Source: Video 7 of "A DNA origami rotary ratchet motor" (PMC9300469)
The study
The authors build a nanoscale device from folded DNA, with no cells involved. A pedestal carrying a triangular platform with three obstacles is fixed to a glass coverslip through biotin-neutravidin bonds. A 550 nm rotor arm sits on a pivot above it. They film how the arm moves with and without an alternating electric field of fixed axis, applied through platinum electrodes in the liquid chamber.

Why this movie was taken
It tests field amplitude on one single particle. Left: raw TIRF fluorescence video; the bright spot is the dye-labelled (Cy5) rotor arm tip, a yellow cross marks its tracked position, and the applied voltage is printed at top left. Right: cumulative angular displacement of the tip in degrees against original frame number. The voltage goes in steps from 0 V up to 60 V, then off; dashed lines every 2,000 frames (8 s) appear to mark the steps. The field is a 5 Hz square wave unless otherwise specified. Filmed at 250 frames per second, 12,000 frames, 48 s; every second frame is shown. No scale bar.

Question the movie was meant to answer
Does the angular movement of the arm depend on the applied voltage, and if so how?

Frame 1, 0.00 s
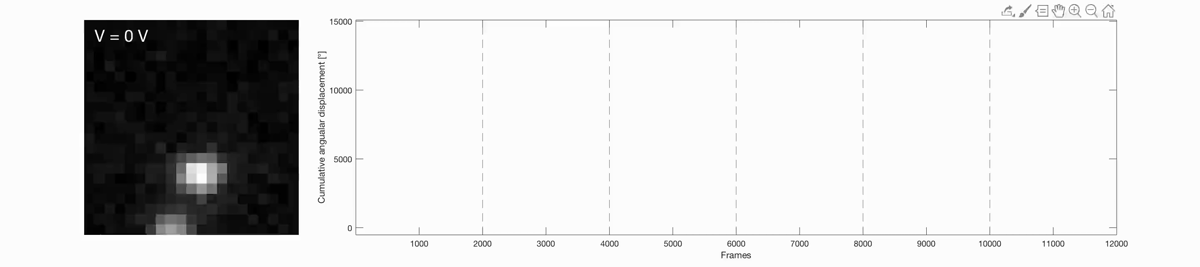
The device is a single folded-DNA machine with no cells and no chemical fuel. A pedestal, held to the glass by biotin-neutravidin bonds, carries a triangular platform with three obstacles, and a 550 nm arm turns on a pivot above it. Water molecules constantly kick the arm, so it should rotate by Brownian motion, probably lingering between obstacles until a large enough kick carries it over one. DNA is negatively charged, so a field in the liquid can push the long arm, both directly and through the fluid flow it drives. A field alternating along one fixed axis prescribes no sense of rotation. Net turning in one direction would therefore require an asymmetry in the device, or in how it sits relative to the field, that rectifies the back-and-forth push. The voltage steps test whether, and how strongly, that happens in this one particle.

At 0 V the arm has only thermal energy to move it. Its Cy5-labelled tip is a compact, diffraction-limited spot, so it covered little distance during this brief exposure, though one frame cannot distinguish a resting arm from a slowly wandering one. The dimmer spot at the field edge is probably a neighbouring particle. No angular displacement has been plotted yet, so this is the undriven baseline.

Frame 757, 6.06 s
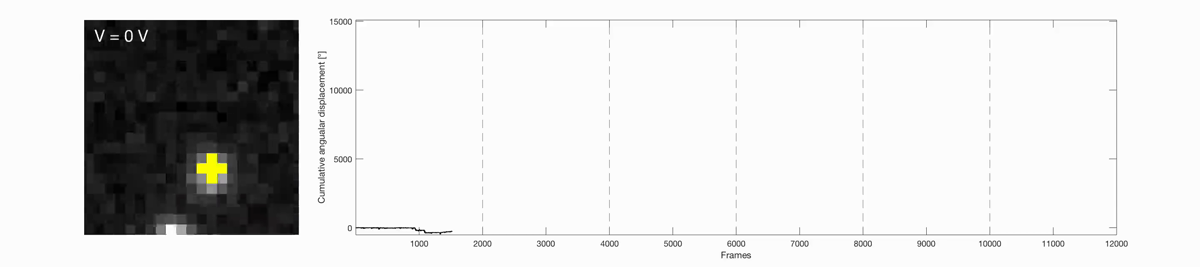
With no voltage applied, the arm behaves as a thermally driven rotor caught in a landscape of energy barriers. For nearly 4 s it only jiggles around one orientation: the Cy5 tip shifts by about a pixel and the cumulative angle stays near zero. It then escapes. From about 3.8 to 4.4 s the tip dwells on the opposite side of its path, roughly 180° away, and by about 4.5 s it is back near where it began, while the trace has dropped in abrupt steps to about -350°. That fits one full turn in the negative sense, made as two half-turn hops. The tip then stays at the first site, so the trace's slight creep back toward zero is probably a counting error, not rotation.

Long dwells broken by quick hops are what Brownian kicks over barriers should give. Two resting sites half a turn apart suggest two main energy wells, with the platform's obstacles probably forming the barriers between them.

One turn is no evidence of directional bias, since a random walk can make it by chance. It does show that the pivot is free and the barriers are passable by heat alone, which sets the baseline for the driven steps.

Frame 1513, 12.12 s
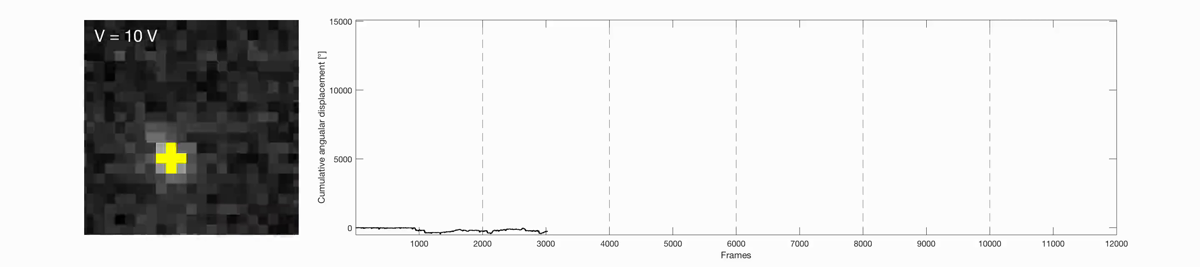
At 10 V the field, on from about 8 s, has not turned the arm's wandering into directed rotation. In the last 2 s without voltage the Cy5 tip stays at its first resting site, although the cumulative angle creeps up by more than 100°. That creep is therefore probably a counting error, and the trace is reliable only to a fraction of a turn. Once the field is on, the cumulative angle dips, recovers almost to zero by about 10.5 s, then falls again to a few hundred degrees negative, leaving no clear net gain.

The arm does still cross between its two opposite sites: the tip keeps to the first one until about 10.6 s, apart from excursions to one side, dwells at the other until about 11.5 s, then returns briefly and is on the move at 12.12 s.

Probably the torque at 10 V tilts the barriers too weakly, compared with thermal energy, for one direction to win. A weak bias could hide in this noise.

The tip now stands about 6 times above background noise, against 15 or more at the start. Much of that loss came between about 4 and 6.5 s, probably as some Cy5 dyes bleached.

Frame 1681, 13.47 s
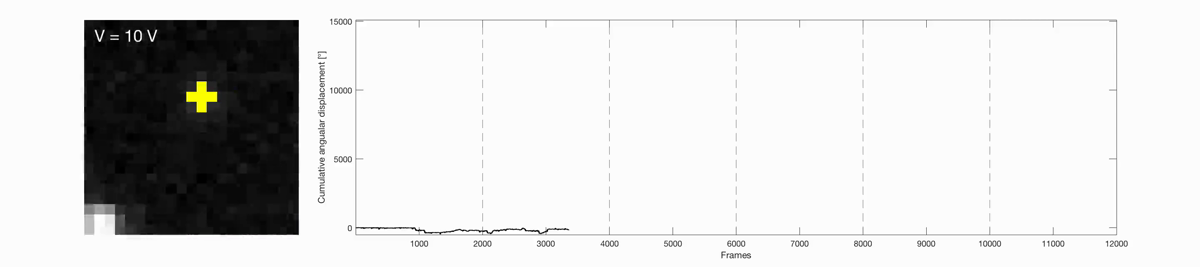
The arm crosses to the opposite side of its path and then stays there, so at 10 V it still hops between resting orientations rather than rotating steadily. The Cy5 tip makes the crossing by 12.34 s. The cumulative angle climbs from a few hundred degrees negative to slightly below zero, cancelling the last loss, and then runs nearly flat.

For the next second or so the tip moves by only about a pixel. At 5 Hz that spans about five field cycles, so neither polarity drives the arm out of this orientation. An obstacle barrier is probably holding it, with the 10 V torque too weak to push it over; brief sticking to the platform would look similar.

A brighter object enters at the field edge and has shifted along it by 13.47 s. It is probably a neighbouring rotor's tip or a loosely held particle. Its brightness probably rescales the display, so the tracked tip's dimming need not mean dye loss, but its position is less certain by eye.

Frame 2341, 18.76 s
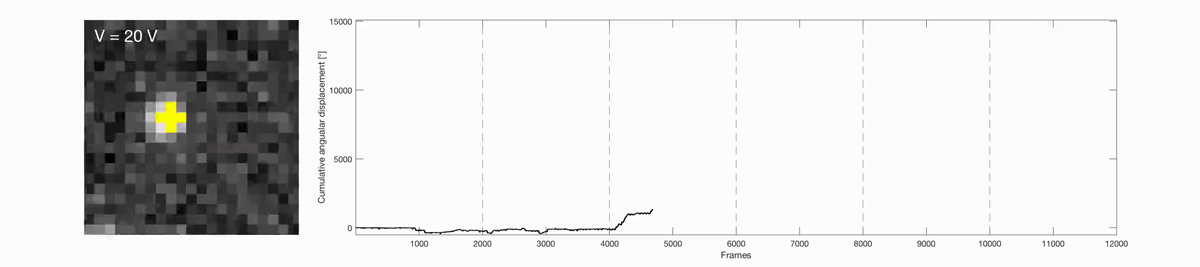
At 20 V the arm begins to turn repeatedly in one direction, the first sign that the alternating field can outcompete thermal wandering. For the rest of the 10 V step it stays trapped near the same orientation, with an almost flat cumulative angle, but within that well it comes to rock by a few tens of degrees in step with the 5 Hz field. The drive therefore already reaches the arm at 10 V without carrying it over a barrier.

The new step starts at about 16 s. Some tenths of a second later the angle climbs from just below zero to roughly 1,000° by about 17.2 s: three positive turns, at about 0.7 per field cycle. The arm then gains almost nothing for over a second, yet the Cy5 tip keeps swinging through a larger arc of roughly 70 to 90° every cycle, before it advances again to about 1,300°.

Probably each polarity reversal now tilts the barriers enough for the arm to cross them sometimes, with the platform's asymmetry favouring one direction. Because several full swings fail in a row, crossing still seems to need a thermal kick. A single burst and pause could still be partly chance.

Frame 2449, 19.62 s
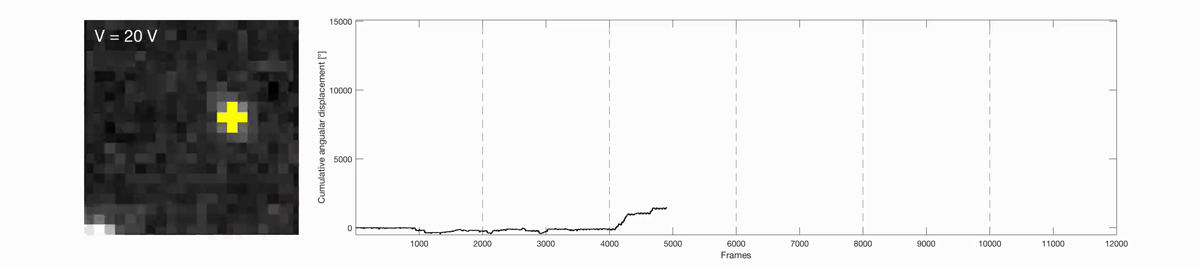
The arm now rocks between orientations instead of rotating, so at 20 V the drive still works in bursts. The cumulative angle edges up to about 1,400°, then runs almost flat for over half a second, about three field cycles. Yet the Cy5 tip swings from one side of its path to the upper part and back by 19.19 s, then passes through the upper part again to reach the far side by 19.62 s. As in the earlier pause, a flat trace on this axis conceals swings of a fraction of a turn.

Probably the field pushes the arm to and fro, and an obstacle turns it back until a thermal kick helps it past. The swings repeat in step with the field period, as that account requires. The late crossing may begin another advance or simply reverse.

The brighter object at the field edge repeatedly comes and goes, which favours a neighbouring rotor's tip over a drifting particle.

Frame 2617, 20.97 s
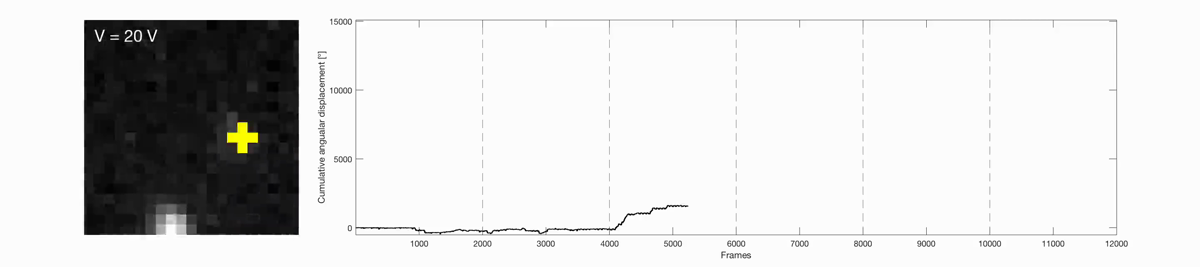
The arm makes one more short advance and then goes back to rocking in place, so the late crossing noted earlier did begin an advance. By about 19.85 s the Cy5 tip has swept from the far side to the lower part of its path, and the cumulative angle has risen by roughly 100 to 200° to about 1,600°. It then stays nearly flat for over a second, some five field cycles.

During this plateau the tip ranges across the lower arc, shifting toward one end by 20.75 s and back to the far side by 20.97 s. The arm therefore moves without gaining turns, probably pushed to and fro between barriers it rarely crosses. The slow-looking sweep may be faster rocking sampled close to the field period.

Forward steps separated by plateaus, with no comparable loss since 16 s, strengthen the case for a directional bias at 20 V. The tip's dimming coincides with the bright neighbour's return, so it probably still reflects display scaling.

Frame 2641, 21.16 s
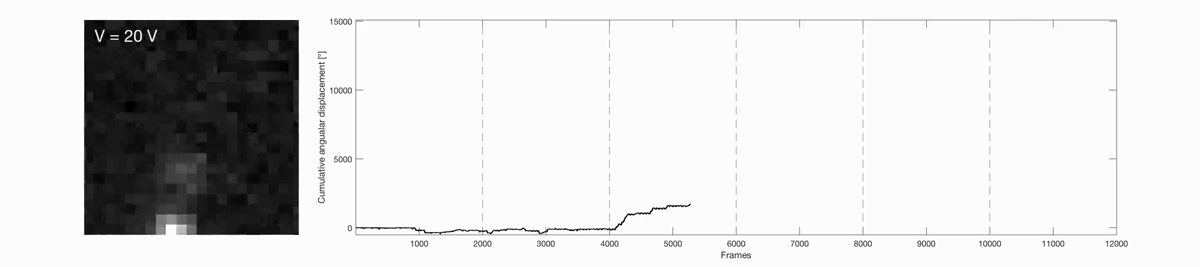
The arm makes a quick swing in the positive direction after a short dwell, within roughly one 5 Hz field cycle. For the first 0.1 s the Cy5 tip shifts only about a pixel. By 21.13 s it has swept to the lower part of its path, near the bright neighbour, and it is still there at 21.16 s. A dwell followed by a swing lasting less than half a field period fits a polarity reversal pushing the arm off one resting orientation, though a thermal hop cannot be excluded.

The cumulative angle ticks up by around 100° from the 1,600° plateau, in the same sense as the earlier advances. That plateau carries small regular teeth, which supports field-driven rocking, so this rise could be another rock that reverses or the start of a new step. The tip is spread out and unmarked at the end, so its exact angle is uncertain.

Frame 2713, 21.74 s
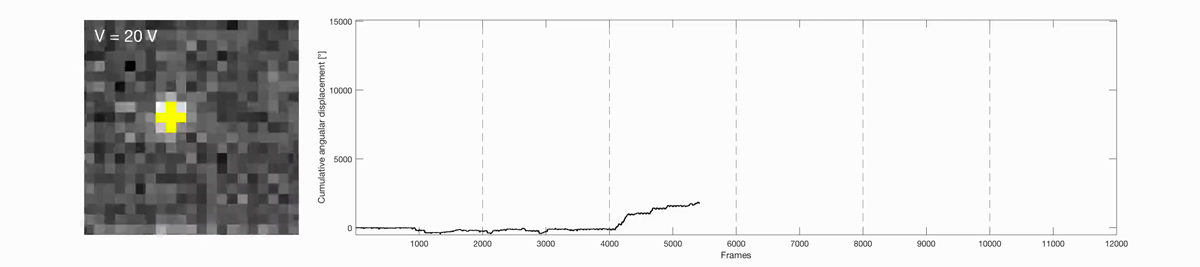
The arm now swings widely around its pivot while gaining only a little net rotation, so at 20 V much of the field-driven motion still cancels. Over about three field cycles the Cy5 tip goes from the lower part of its path to the upper part, across to the far side and back. It then returns to the lower site and finally to the far side. Meanwhile the cumulative angle rises only from about 1,600° to 1,800°. The earlier upward tick was therefore held rather than reversed, extending the positive bias.

The tip revisits both the lower and far-side sites about 0.4 s apart, or two field cycles. This suggests preferred orientations, probably set by the obstacles, between which each polarity pushes the arm. Samples this sparse cannot tell rocking from a near-complete turn.

The bright neighbour moves well into view at 21.55 s, then retreats, which fits another rotor's tip. The tracked tip is unmarked then, so its angle may be unreliable there.

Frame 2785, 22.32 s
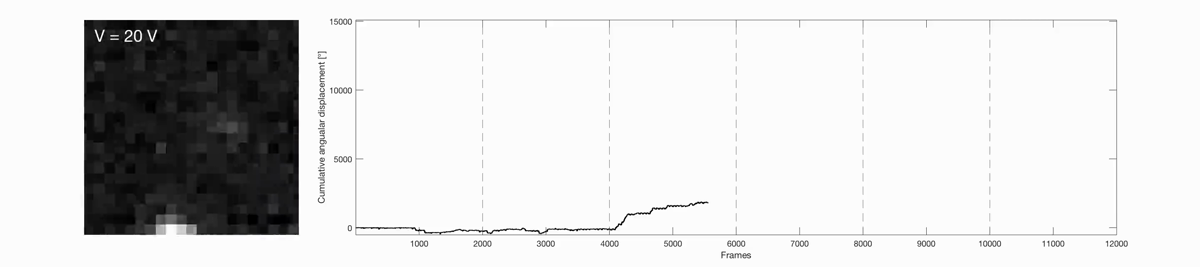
The arm now rocks to and fro in step with the alternating field, gaining almost no net rotation. Between 21.74 and 22.22 s the Cy5 tip alternates between the far side of its path and the upper part, changing place about every 0.1 s. That is the half-period of a 5 Hz field, so each polarity probably pushes the arm toward one of two resting orientations. The cumulative angle stays close to 1,800°, which settles an earlier ambiguity: complete turns at this pace would have added hundreds of degrees.

An obstacle probably stops each swing, so at 20 V the torque moves the arm readily within its allowed arc but seldom carries it out. At 22.32 s a faint, unmarked spot, probably the tip, lies opposite the far-side site instead of back at it. The arm may be escaping that arc, but the trace shows no clear advance yet.

The neighbour also shifts between successive half-cycles, consistent with a second field-driven rotor.

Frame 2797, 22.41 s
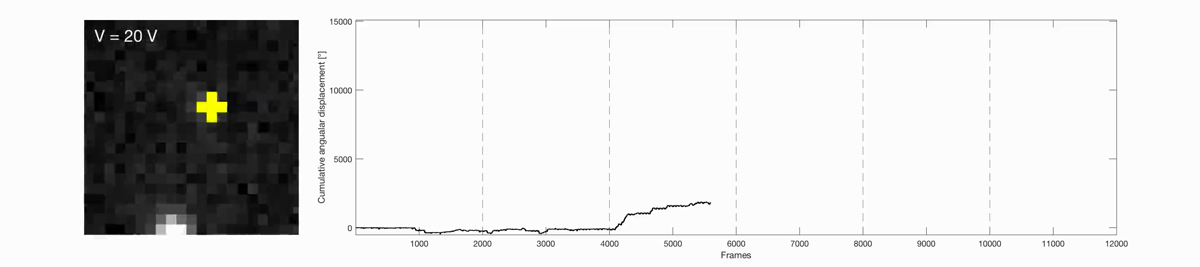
The arm makes one more field-driven rock and returns, so the possible escape suggested at 22.32 s did not happen. Within about 10 to 20 ms the Cy5 tip jumps from its off-site position back to the far side of its path, and the cumulative angle drops by roughly 100°. By 22.41 s the tip is in the upper part again and the trace is back near 1,800°, leaving essentially no net rotation.

The jump takes only a small part of the 100 ms half-period. The arm therefore probably flips soon after each polarity reversal and spends the rest of the half-cycle pressed against a barrier. At 20 V, liquid drag is then not what limits it; crossing the obstacle is.

The neighbour leaves the field as the tip jumps and is back by the time the tip returns. Such joint timing favours a shared electrical drive over two independent thermal hops, though it covers only one cycle.

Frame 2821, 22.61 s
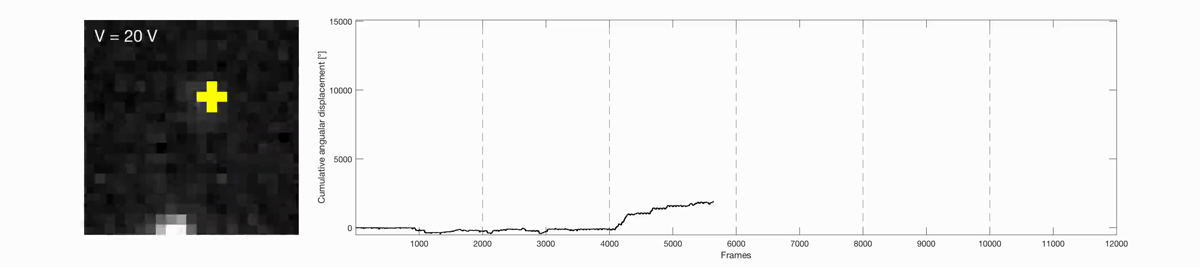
The arm completes another to-and-fro swing locked to the field, with at most a small gain in net rotation. Half a field period after the last frame, at 22.51 s, the Cy5 tip lies about four pixels across its path. It is back by 22.57 s and still there at 22.61 s, one full period on, within about a pixel of its starting site. Returning to the same site at the same field phase is what an arm held by one barrier per polarity should do.

The cumulative angle ends near 1,900°, up by roughly 100°. That is no larger than the recent rocking, so it does not count as a crossing.

The neighbour again nearly leaves the field while the tip is across, and returns with it. A second cycle of joint timing strengthens the case for a shared electrical drive. The tip is very dim while the neighbour is bright, so the small gain could also be tracking error.

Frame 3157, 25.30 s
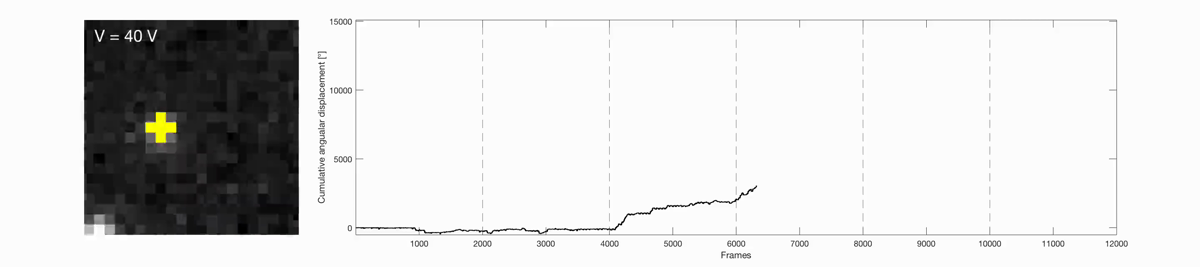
Doubling the voltage to 40 V turns the arm's halting advance into nearly continuous rotation in the same positive direction. During most of the last 1.4 s at 20 V the arm is trapped: from about 22.65 to 23.55 s the Cy5 tip stays at the lower site, the first well of the undriven arm, and the cumulative angle slips slightly, from above 1,900° to about 1,800°. Some 0.3 s before the printed step at 24 s it escapes and resumes wide swings, probably by a thermal hop.

From 24 s the angle then climbs to about 3,000° by 25.30 s: nearly three turns, or roughly 0.4 turn per 5 Hz cycle. The 20 V step averaged about a third of that rate.

Small backward teeth persist in the climb, so the arm still swings back partway but now keeps more of each forward swing. Probably the stronger torque lowers the barriers enough that crossing rarely waits for a favourable thermal kick. The unchanged direction suggests a fixed asymmetry in the device or its alignment with the field. However, 20 V also opened with a comparably fast burst before stalling, so the gain must last longer to count as voltage dependence.

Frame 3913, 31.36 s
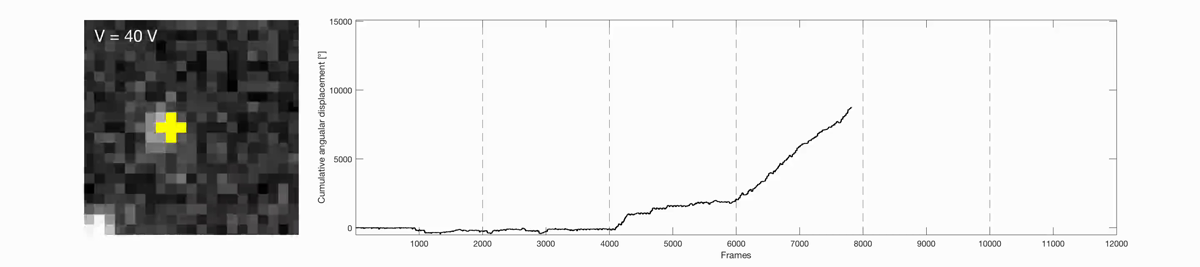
The arm sustains its rotation for nearly the whole 40 V step, so the fast start was not another short burst like the one at 20 V. The cumulative angle climbs from about 3,000° to 8,700° in 6 s, roughly 16 net turns in the same positive direction. That averages just over half a turn per field cycle, more than three times the 20 V rate for twice the voltage. The climb slows mildly between about 29 and 30.5 s, then recovers, with no long plateau.

The rotation stays locked to the field. In most cycles the Cy5 tip is on one side of its path in one half-period and near the opposite side in the other, more regularly than at 20 V. Each polarity therefore probably pulls the arm to its own side, and net turning arises when the return trip goes onward round the circle instead of back the way it came. Half a turn per cycle would then mean that only about half of the cycles are completed forward, the others reversing. A steeper-than-proportional response would suit barrier-limited motion, but two voltages cannot establish the law.

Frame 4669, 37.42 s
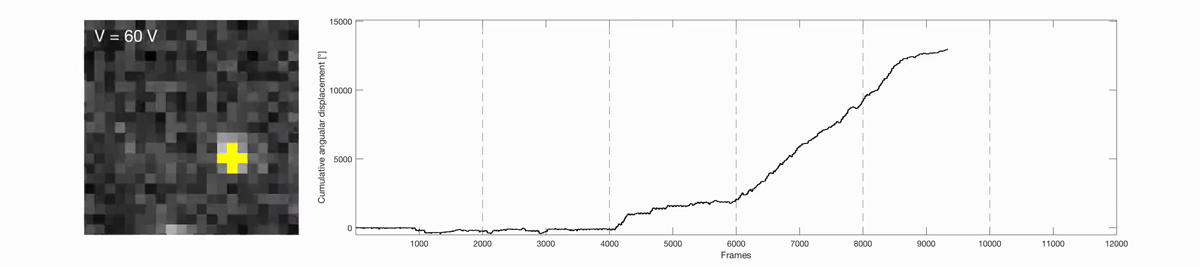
At 60 V the arm first rotates slightly faster, then loses most of its net gain, so more voltage does not simply buy more turning. After a brief setback near the end of the 40 V step, the cumulative angle climbs from about 9,200° at 32 s to 12,100° by 34.4 s. That is roughly two-thirds of a turn per field cycle, only modestly above 40 V. The trace then bends over and reaches just under 13,000° at 37.42 s, a rate close to the 20 V average.

The arm keeps moving throughout. During the slowdown the Cy5 tip still swings between nearly opposite sides of its path in step with the 5 Hz field, as widely and regularly as before. A lost field or a stuck arm would have shrunk those swings, so what fails is probably rectification: more return trips go back the way they came, and the swings cancel.

Strong torque could do this by driving the arm over the barriers in both directions. In a simpler DNA rotor, speed likewise rises, peaks and drops at excessive amplitude (PMC11066961). Voltage alone does not explain why the change comes mid-step, so a small change in the device or its alignment may also contribute. Tracking gaps could hide some turns after 36 s, but not at the bend, where the tip is almost always marked.

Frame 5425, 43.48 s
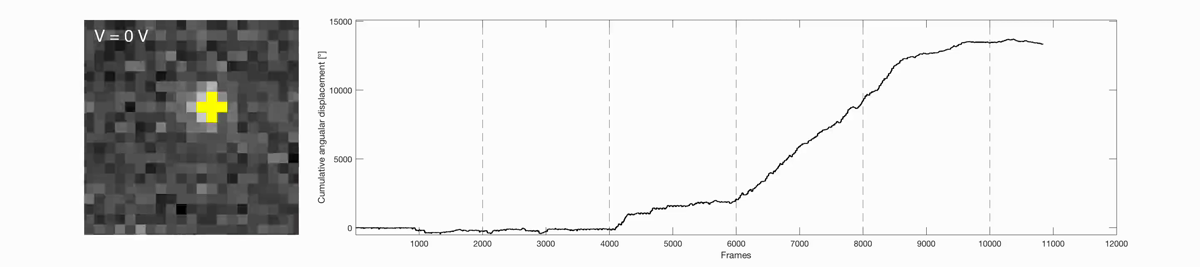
Directed rotation ends, and the arm returns to wandering about one orientation like the undriven rotor. At 60 V it first gains about 500° more, and the trace levels off near 13,500° from about 38.6 s. Until about 39.1 s the Cy5 tip still swings between opposite sides of its path at the field's pace. It then settles in the upper part, about 0.9 s before the printed voltage drops to zero. Probably the field itself stopped then: a second particle, in the paper's companion voltage sweep, loses its 5 Hz swing at the same printed moment. The last part of the plateau is therefore probably not a stall under drive.

After switch-off the tip stays in the upper arc, one of the two wells, apart from brief excursions to one side. The trace rises slightly, then falls by about 300°, but the tip shows no matching passage round the circle. The fall is probably a counting error, as the dim tip is often unmarked.

At this scale drag erases momentum, so no coasting is expected. Nor do the roughly 37 accumulated turns unwind, which argues against the pivot storing them as twist. The neighbour still comes and goes without voltage, so its mobility does not require the field.

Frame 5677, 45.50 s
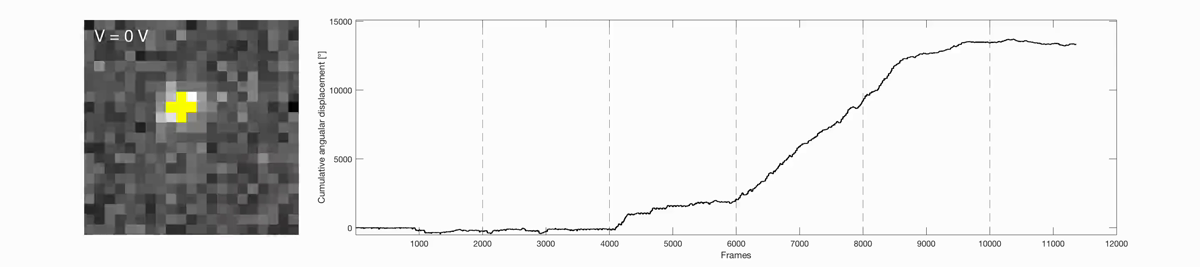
With the field off, the arm keeps diffusing within a limited arc and gains no net rotation. The Cy5 tip stays in the upper part of its path but moves along it in both directions: about two pixels one way by 43.82 s, gradually back to its starting side by 45.16 s, then about three pixels the other way by 45.50 s. The cumulative angle stays near 13,300°, with only a shallow dip at about 44.8 s that mostly recovers.

Such reversing excursions fit thermal motion within one well between obstacles, probably with no barrier crossed, although fast swings between the sampled moments could be missed. The arm resembles the undriven rotor of the first 8 s, so the 60 V step left it neither rigidly stuck nor turning by itself. The excursions follow no 5 Hz rhythm, unlike the driven swings, which fits an arm moved by heat alone. More than 5 s after switch-off, the accumulated turns still have not unwound, further weakening the case for stored twist.

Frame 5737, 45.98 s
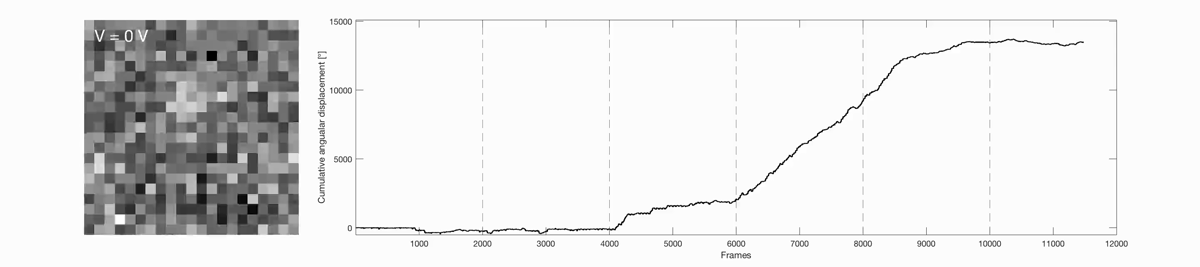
The undriven arm keeps diffusing to and fro within the same arc, and its tip signal drops sharply at the end. From 45.50 to 45.82 s the Cy5 tip moves two or three pixels along the upper part of its path, back, and out again, reversing within about 0.1 s. This is not paced by any field, so Brownian motion within one well remains the simplest account. The cumulative angle rises by only about 100 to 200°, too little to count as a turn.

By 45.90 s the tip is barely above background, and at 45.98 s it is a faint, spread-out patch near the same site. No bright neighbour is in view, so display rescaling, the explanation for earlier dimming, does not fit here. The tip probably emits or collects less light, through Cy5 blinking or partial bleaching, or because thermal motion lifted it out of the thin TIRF layer. It is unmarked in both moments, so the final rise in angle may be tracking error.

